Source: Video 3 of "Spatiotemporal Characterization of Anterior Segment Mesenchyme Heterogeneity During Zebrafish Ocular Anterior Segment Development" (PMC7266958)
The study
The authors use zebrafish embryos to follow periocular mesenchyme, the largely neural crest-derived cells that help build the front of the eye (anterior segment). They film several GFP reporter lines.

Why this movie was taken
It is the live recording for the Tg[pitx2C4:GFP] line, matched by file number and caption; no label in the frames confirms it. The embryo is living, anaesthetised, PTU-treated against pigment and mounted on its side. Green is GFP driven by a pitx2 enhancer; GFP persists, so it marks cells that have used the enhancer, not only those using it now. Single panel, 3D-rendered confocal stacks (75 µm deep, 3.5 µm steps), 20x objective, 28°C. The caption says 22–46 hours post fertilization; the methods give one stack per 10 min for 24 h. The file has about 68 distinct images, so the spacing between them is unsure. The first and last frames show no clock, scale bar or orientation mark.

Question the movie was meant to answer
Where are the GFP-positive cells in the developing front of the eye, and how, if at all, do their positions, shapes and numbers change over time?

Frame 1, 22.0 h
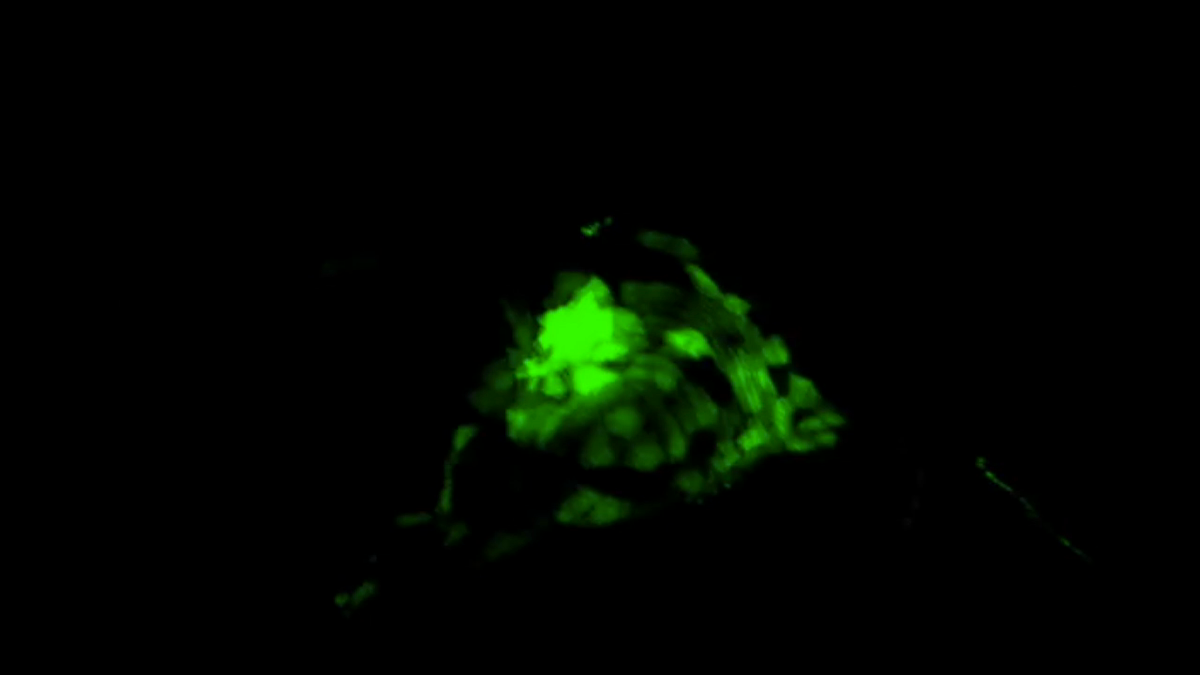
The periocular mesenchyme is a loose population of cells, largely from cranial neural crest, that gathers around the optic cup and then moves into the space between the lens and surface ectoderm. From other work, it contributes to the corneal endothelium and stroma, the iris stroma and the drainage tissue at the iridocorneal angle. Pitx2 is a transcription factor these cells need, and losing one copy in humans can cause Axenfeld-Rieger syndrome. Here a pitx2 enhancer drives GFP, and because GFP persists, it records which cells have used the enhancer. The recording tests whether such cells spread around the eye, enter its front or multiply.

At 22 h many cells already carry GFP, but unevenly: a tightly packed cluster is so bright that its cells cannot be counted, while dimmer neighbours show as separate rounded or elongated bodies. Elongated cells line up along a curved band on one side of the cluster, probably following the rim of the eye, and a few isolated cells lie well outside the main group, as expected of loose mesenchyme. The dim, curved array beneath the cluster could instead be lens or optic cup epithelium; without a tissue marker I cannot tell. Whether any cell is migrating needs later frames.

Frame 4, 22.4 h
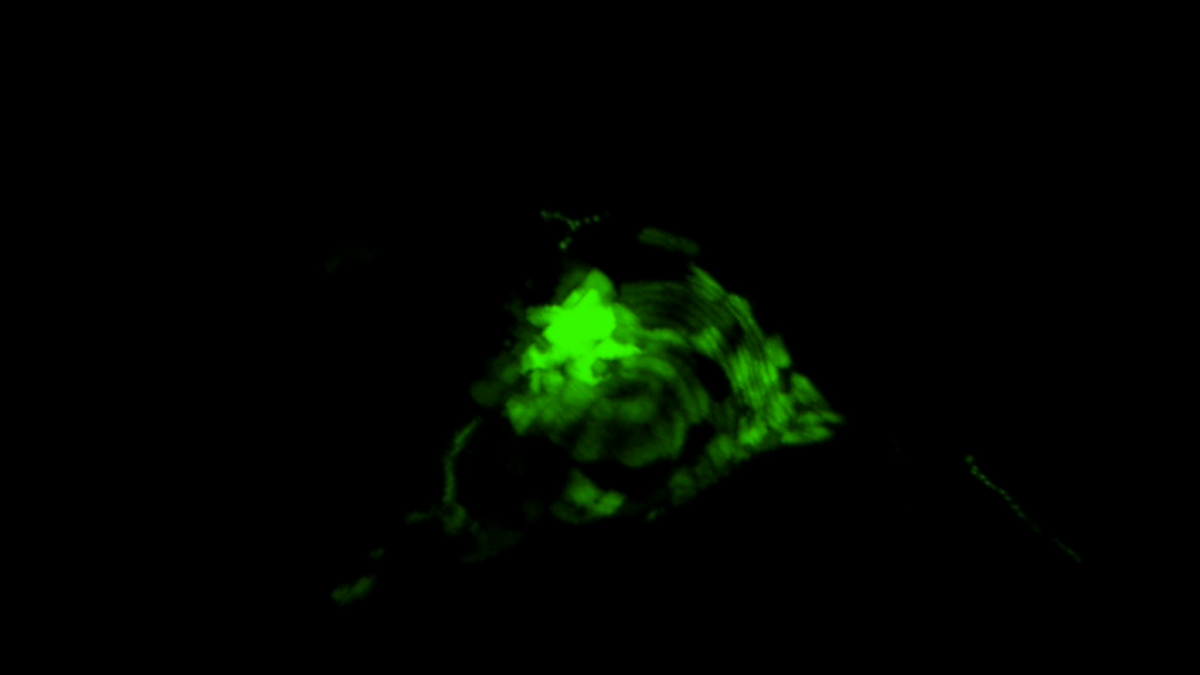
The GFP-positive cells change shape and arrangement locally, but their overall distribution around the eye holds. The dense cluster and the curved band keep their places, and the outlying cells stay well apart, so there is no clear net migration yet. The visible change comes in one step, too coarse to follow individual cells.

Beneath the cluster, the separate rounded bodies are replaced by a smoother, concentric arc. This could be cells flattening or turning over a curved surface such as the lens or optic cup, but a slight tilt or shift in depth would look similar. The fine parallel lines in the curved band may partly be contours of the 3.5 µm optical sections, so my earlier reading of aligned, elongated cells there is less secure.

Above the cluster, a small spot is now a thin, branched, beaded process. It could be a growing sensory axon or a mesenchymal protrusion; its parent cell is not visible.

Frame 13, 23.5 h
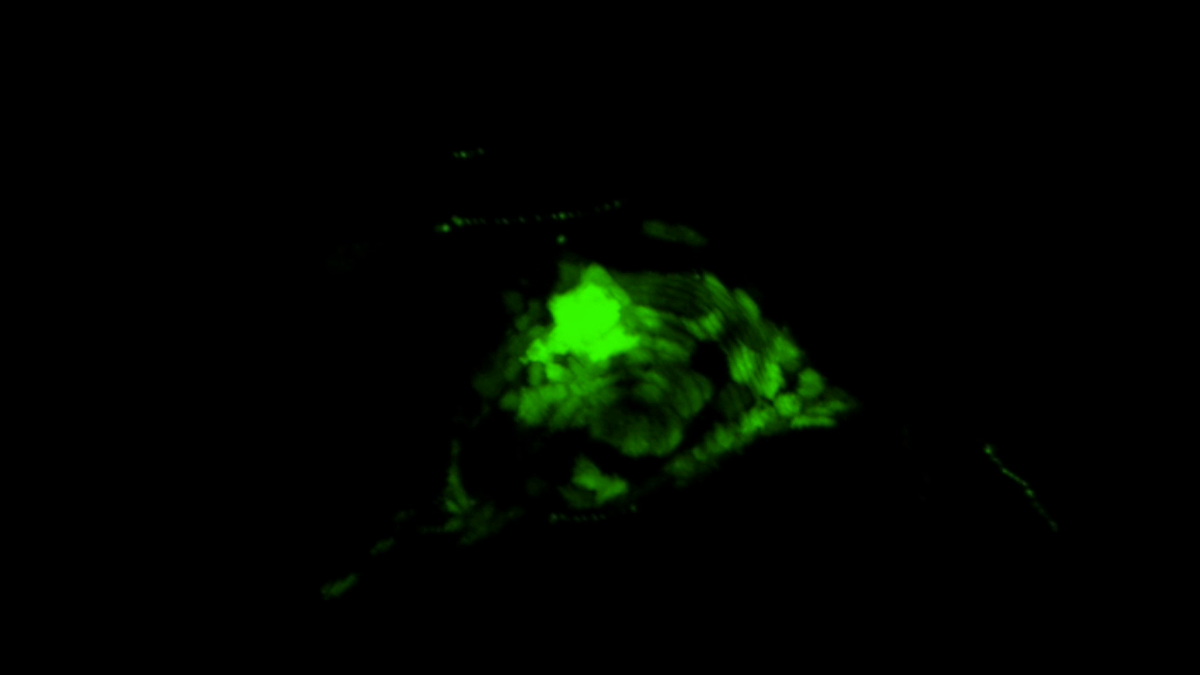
Thin beaded processes now change far more than the mesenchyme. The one above the cluster lengthens to more than twice its span: its tip, on the side away from the curved band, advances in every frame while the other end barely moves, and its side branch shrinks to a spot. Steady growth at one tip, with beads along a thin shaft, makes a mesenchymal protrusion less likely and fits a sensory axon, probably trigeminal, exploring beneath the skin. Similar beaded segments appear farther above it and below the eye, though they may be entering the imaged volume. A beaded process beyond the outer corner, already present at 22.0 h, instead shortens from its far end by about a quarter, so growth and withdrawal occur side by side.

The mesenchyme rearranges locally without net spread. At the outer corner of the band, a few cells become distinct and rounded, perhaps loosening contacts or preparing to divide, but I see no division. On the opposite side, a long strand loses its upper part, by retraction or by leaving the imaged depth. The concentric arcs beneath the cluster break up into streaks, so they remain poor evidence of cell shape.

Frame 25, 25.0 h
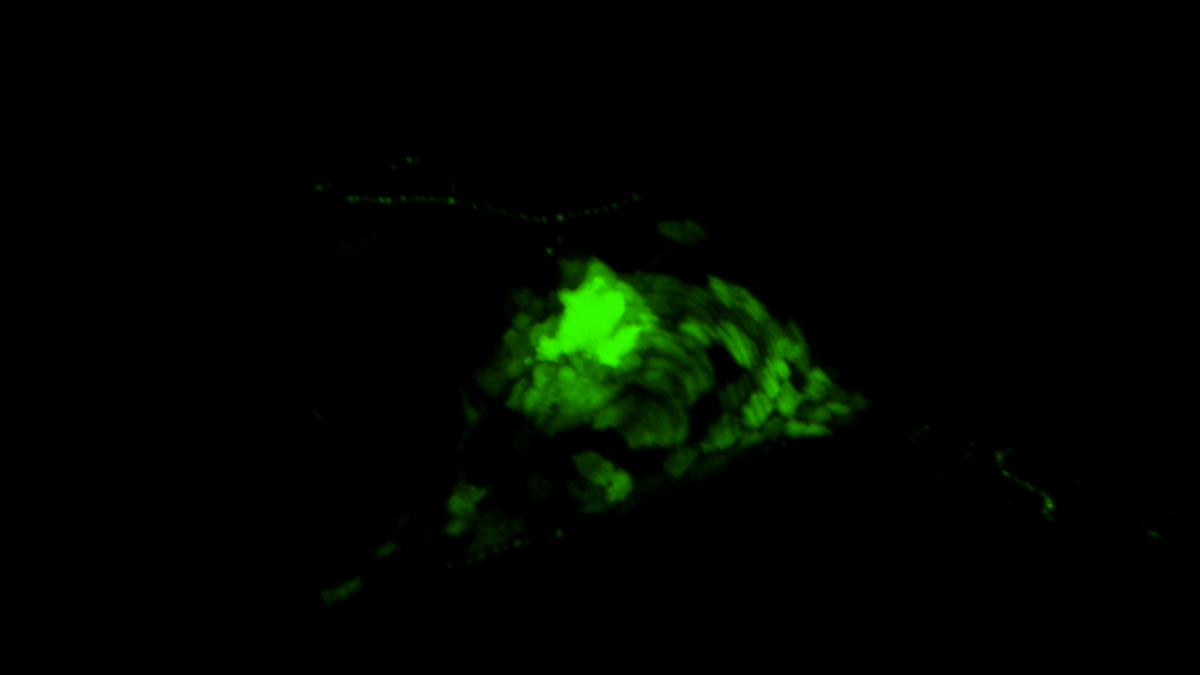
The mesenchyme loosens and reshapes within its territory, still without net spread around the eye. At the outer corner, cells separate around a widening gap, and the row along the lower edge breaks into more distinct bodies. Those I suggested might be preparing to divide show no clear division; changing cell contacts explain this better. Along the inner side of the curved band, one cell shifts a short way toward the top of the eye and becomes longer, aligned with the band. It is probably crawling along the eye rim, though a small tilt could contribute.

On the opposite side, the strand lengthens and forks by 24.2 h, then thins and breaks, leaving a compact body at its base. This favours a mesenchymal protrusion extending and withdrawing, but depth loss remains possible.

The upper process keeps advancing at the same tip, and the one below the eye also extends, strengthening the axon reading.

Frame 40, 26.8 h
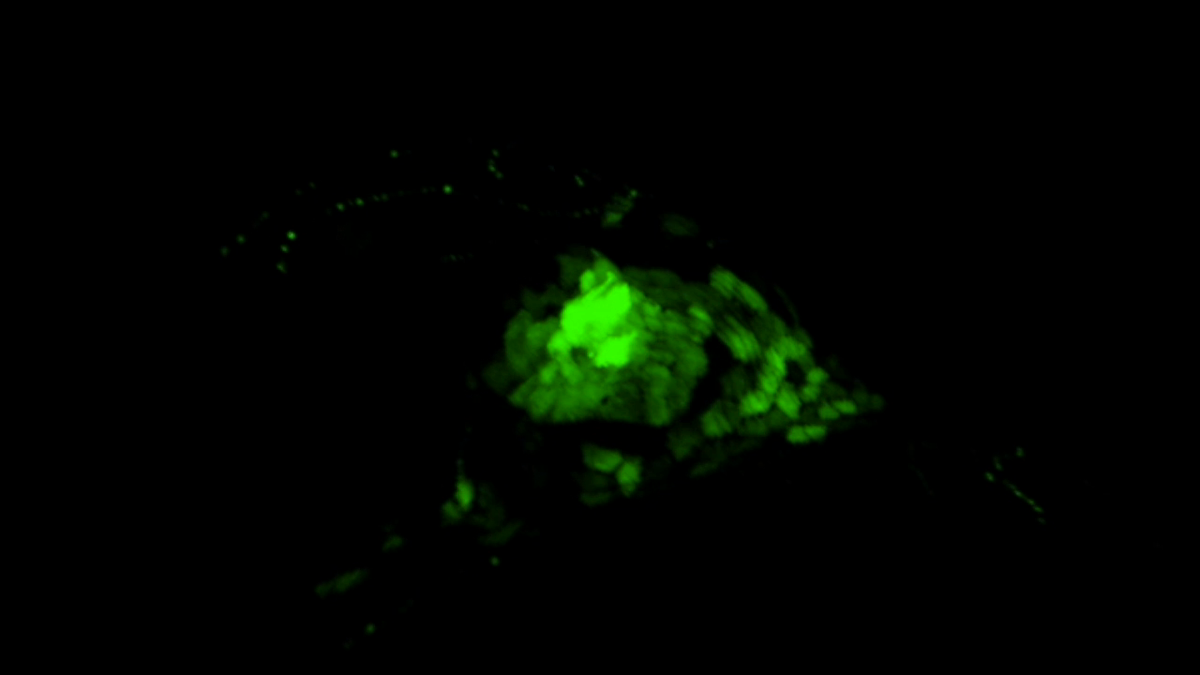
The mesenchyme remains around the eye, with small adjustments rather than collective migration. At the outer corner, cells become more distinct and the pointed end reaches slightly farther out, probably by local crawling or shape change. The rim cell I suggested was crawling makes no clear further progress. A slender cell lying along the outside of the band comes into view faintly from 25.3 h and is distinct by 26.4 h, entering the imaged depth or gaining GFP. Below the eye, two touching cells become better separated; both were already present, so this is not a division. Beneath the cluster, the arcs give way to a fuller, blocky mass, which could be cells packing together or a change in depth.

The compact outlying cell below the eye again sends a thin strand toward the cluster, clearest at 25.7–26.1 h, then keeps only a short spike by 26.8 h. Repeated extension and withdrawal from one base favours mesenchymal probing.

The upper axon-like process continues past the eye; its tip curves downward and ends in two beaded paths by 26.8 h, probably a branching axon. A bead below the eye also advances, mostly before 26.2 h, while the process beyond the outer corner shows no net growth.

Near the upper process's trailing end, a cell appears at 26.4 h and brightens. It probably entered the imaged depth, though new GFP accumulation is possible; its link to the process is unproven.

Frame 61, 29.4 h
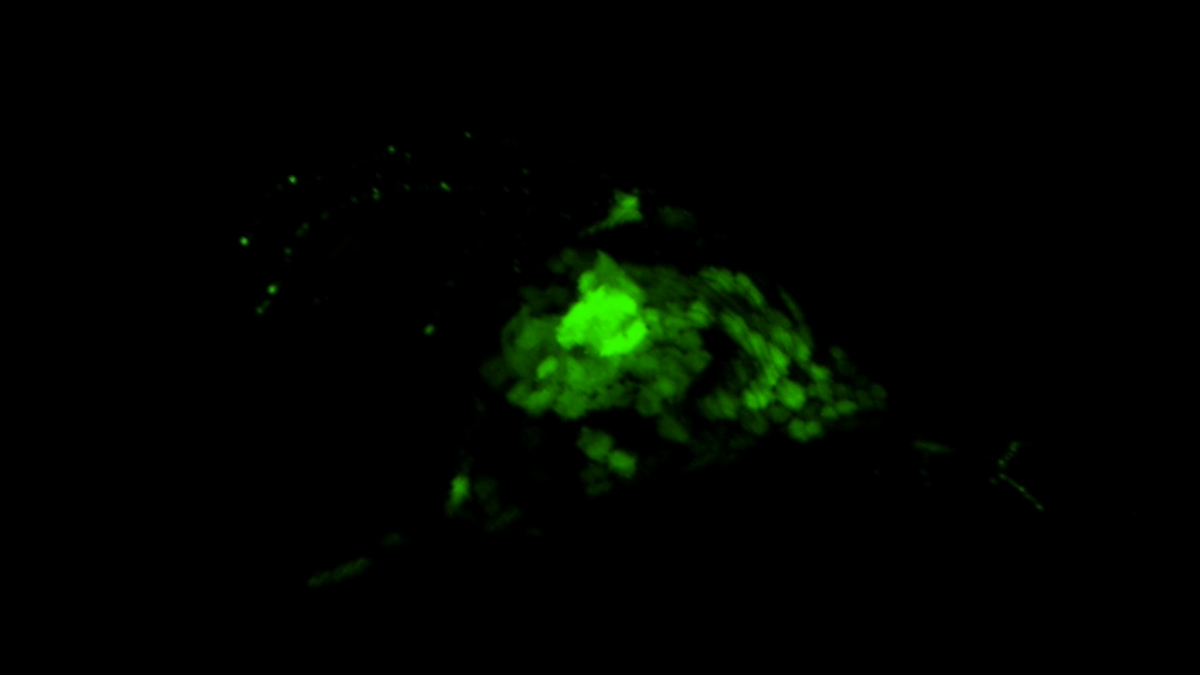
The mesenchyme at the outer corner packs together again: cells on either side of the gap close it gradually, and it is barely visible by 29.4 h. The earlier loosening was therefore reversible, as expected when cells keep changing contacts rather than dispersing. Below the eye, the two neighbouring cells edge toward it, possibly by crawling, though tilt could contribute. The mass beneath the cluster resolves into separate bodies, by loosening or depth change; I see no clear division.

The bright cell above the cluster extends a tapered protrusion toward it through 28.9 h, then broadens at its far end while the tail thins. This suggests a motile, polarised cell, probably mesenchymal, making it a weaker candidate for the axon's cell body. A strand from the cell below the eye reappears at 28.5 h and fades, consistent with repeated probing.

The upper axon-like branch advances until about 28.2 h, then stalls or slightly withdraws as its beads scatter. Beyond the outer corner, the process shows a clearer fork without net growth.

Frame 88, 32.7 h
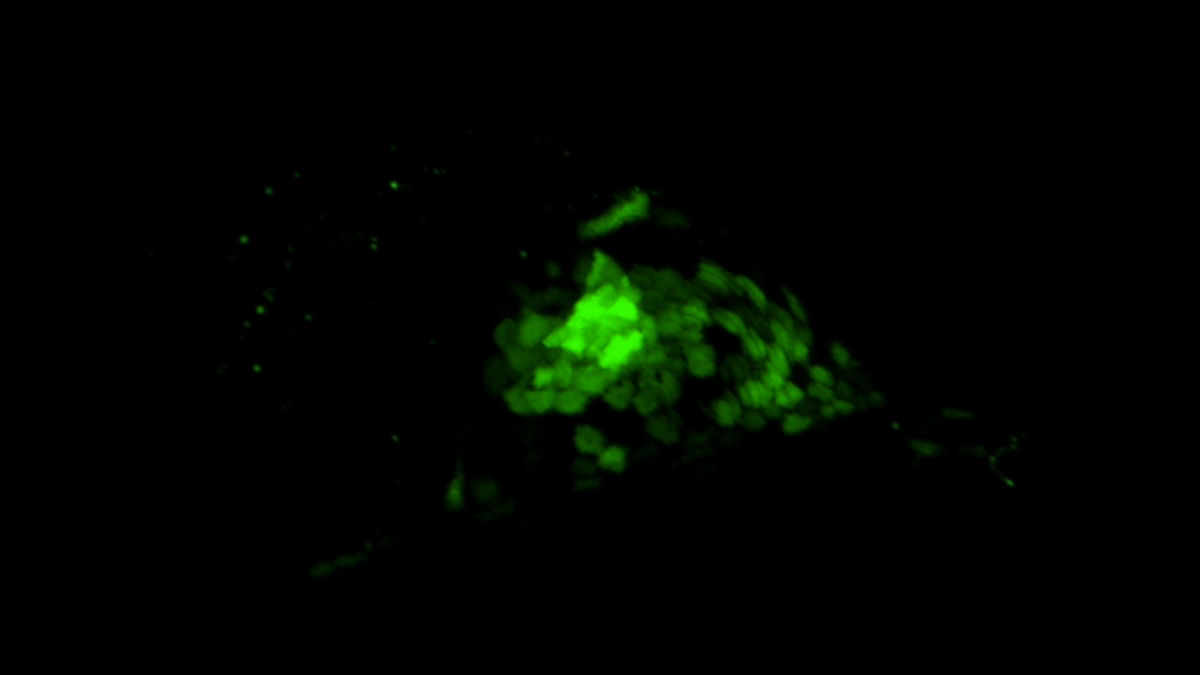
The mesenchyme keeps its territory but becomes looser and more clearly cellular, again without net spread. Between the cluster and the curved band, dim cell bodies gradually occupy the lower part of the empty space, leaving a smaller gap by 32.7 h. Neighbouring cells probably crawl or extend into it, though cells rising into the imaged depth would look alike. The outer-corner cells separate again, so their earlier packing was also temporary. The brightest cluster resolves into angular blocks and develops a pointed edge; this suggests shape change and looser packing, not added cells. I see no clear division.

The cell above the cluster first draws in its thin tail, then from about 31.6 h stretches steadily into a spindle along the same axis. This cycle of shortening and re-extension strengthens the motile mesenchymal reading.

The upper axon's downward branch resumes growth after its pause: its leading beads pass their earlier limit by 29.8 h and creep farther down beside the eye, more slowly than during its first advance. Several beads behind the tip hold nearly fixed places, as varicosities along a settled shaft would. Other beads scatter on both sides, possibly side branches, but those cannot be traced. Beyond the outer corner, the fork's longer arm shortens early and fluctuates, consistent with exploratory retraction.

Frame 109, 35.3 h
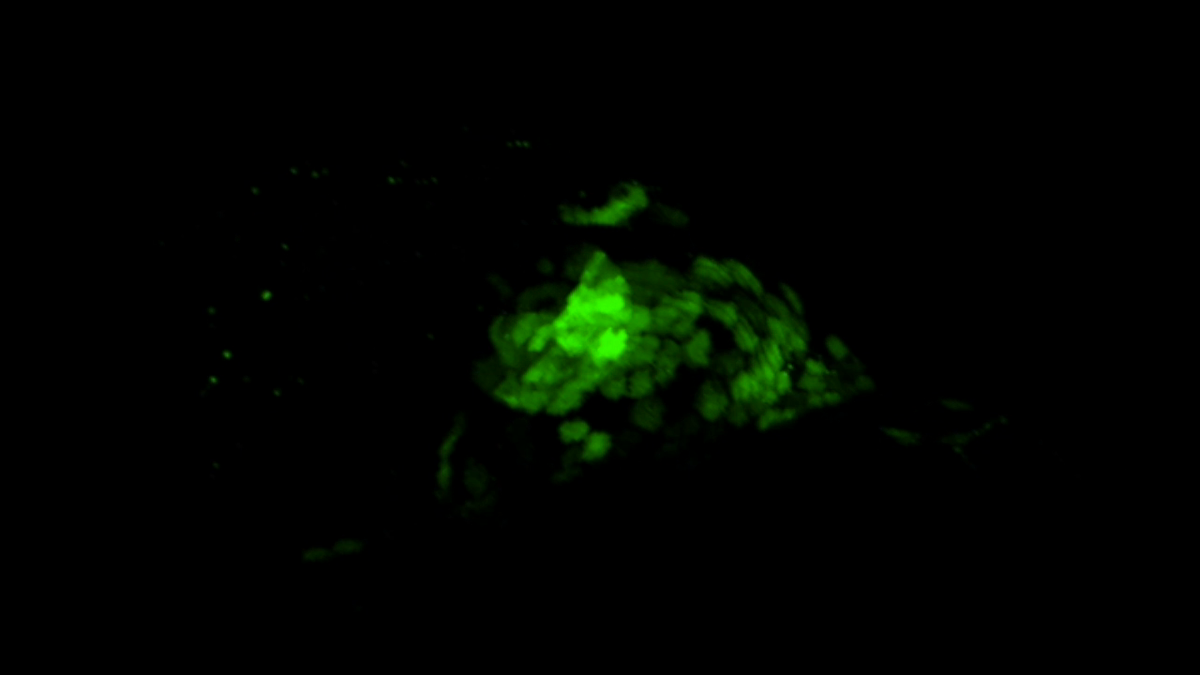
The mesenchyme still holds its territory while individual cells change polarity and shape. The cell above the cluster turns: its lower end no longer points toward the cluster but extends away from the curved band from about 33.6 h, bending the spindle while its opposite end stays nearly fixed. A motile mesenchymal cell redirecting its protrusion explains this best.

Below the eye, the compact outlying cell abruptly extends a thin, curved strand between 34.4 and 35.3 h, resuming its probing. Beyond the outer corner, a dim spindle cell lengthens and shifts slightly toward the eye, more than the general drift, so it may be crawling inward. Lower cluster cells look longer and more aligned, though optical-section contours could contribute. Filling of the gap beside the band stalls; I see no clear division.

The outer fork's longer arm withdraws further and fades. From about 34.2 h a bright bead moves from the outer corner onto the band, possibly an axon tip crossing the eye, although no shaft can be followed behind it. The upper axon's downward branch advances until about 34.2 h and then gains nothing more by 35.3 h, while the beads along it keep their places. Other work finds that trigeminal arbors have covered the head skin by 36 h (PMC2805760), so slowing at this age fits the axon reading.

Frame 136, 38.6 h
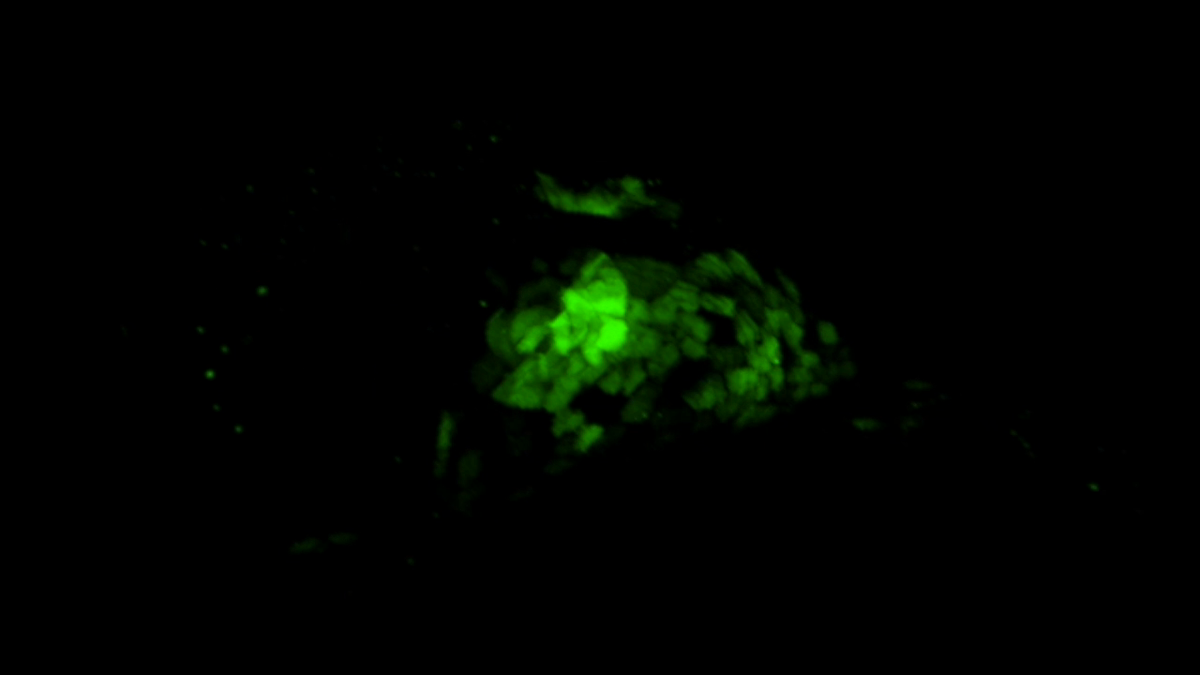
The mesenchyme keeps remodelling in place, while GFP-positive cells beyond the outer corner move toward it. Two spindle-shaped cells there shift steadily inward, narrowing the gap as the corner's pointed end also draws in. Because they and the nearby axon fork shift together, moving tissue or head rotation may carry them, so my earlier crawling reading is less secure.

The cell above the cluster redirects its protrusion again: its leading end becomes blunt and ragged by 36.4 h, then stretches upward, away from the eye, through 38.6 h, probably while seeking a new direction. The outlying cell below the eye does more than probe this time. Its strand thickens while the compact base empties by about 36.8 h, leaving a spindle that stays nearer the cluster through 38.6 h. The cell has probably moved forward into its own protrusion, by roughly one body length and well beyond its rounded neighbour's small shift. Nearby, the inner of the two neighbouring cells comes to touch the cluster's lower edge. The gap beside the band stays open, and I see no clear division.

The bead on the band crosses the eye to its lower edge by 37.5 h, then stalls and fades. Its pace matches the upper axon's early tip, which suits an axon tip, but with no visible shaft a GFP-filled fragment carried by a fast cell remains possible. New beads also appear farther beyond the outer corner.

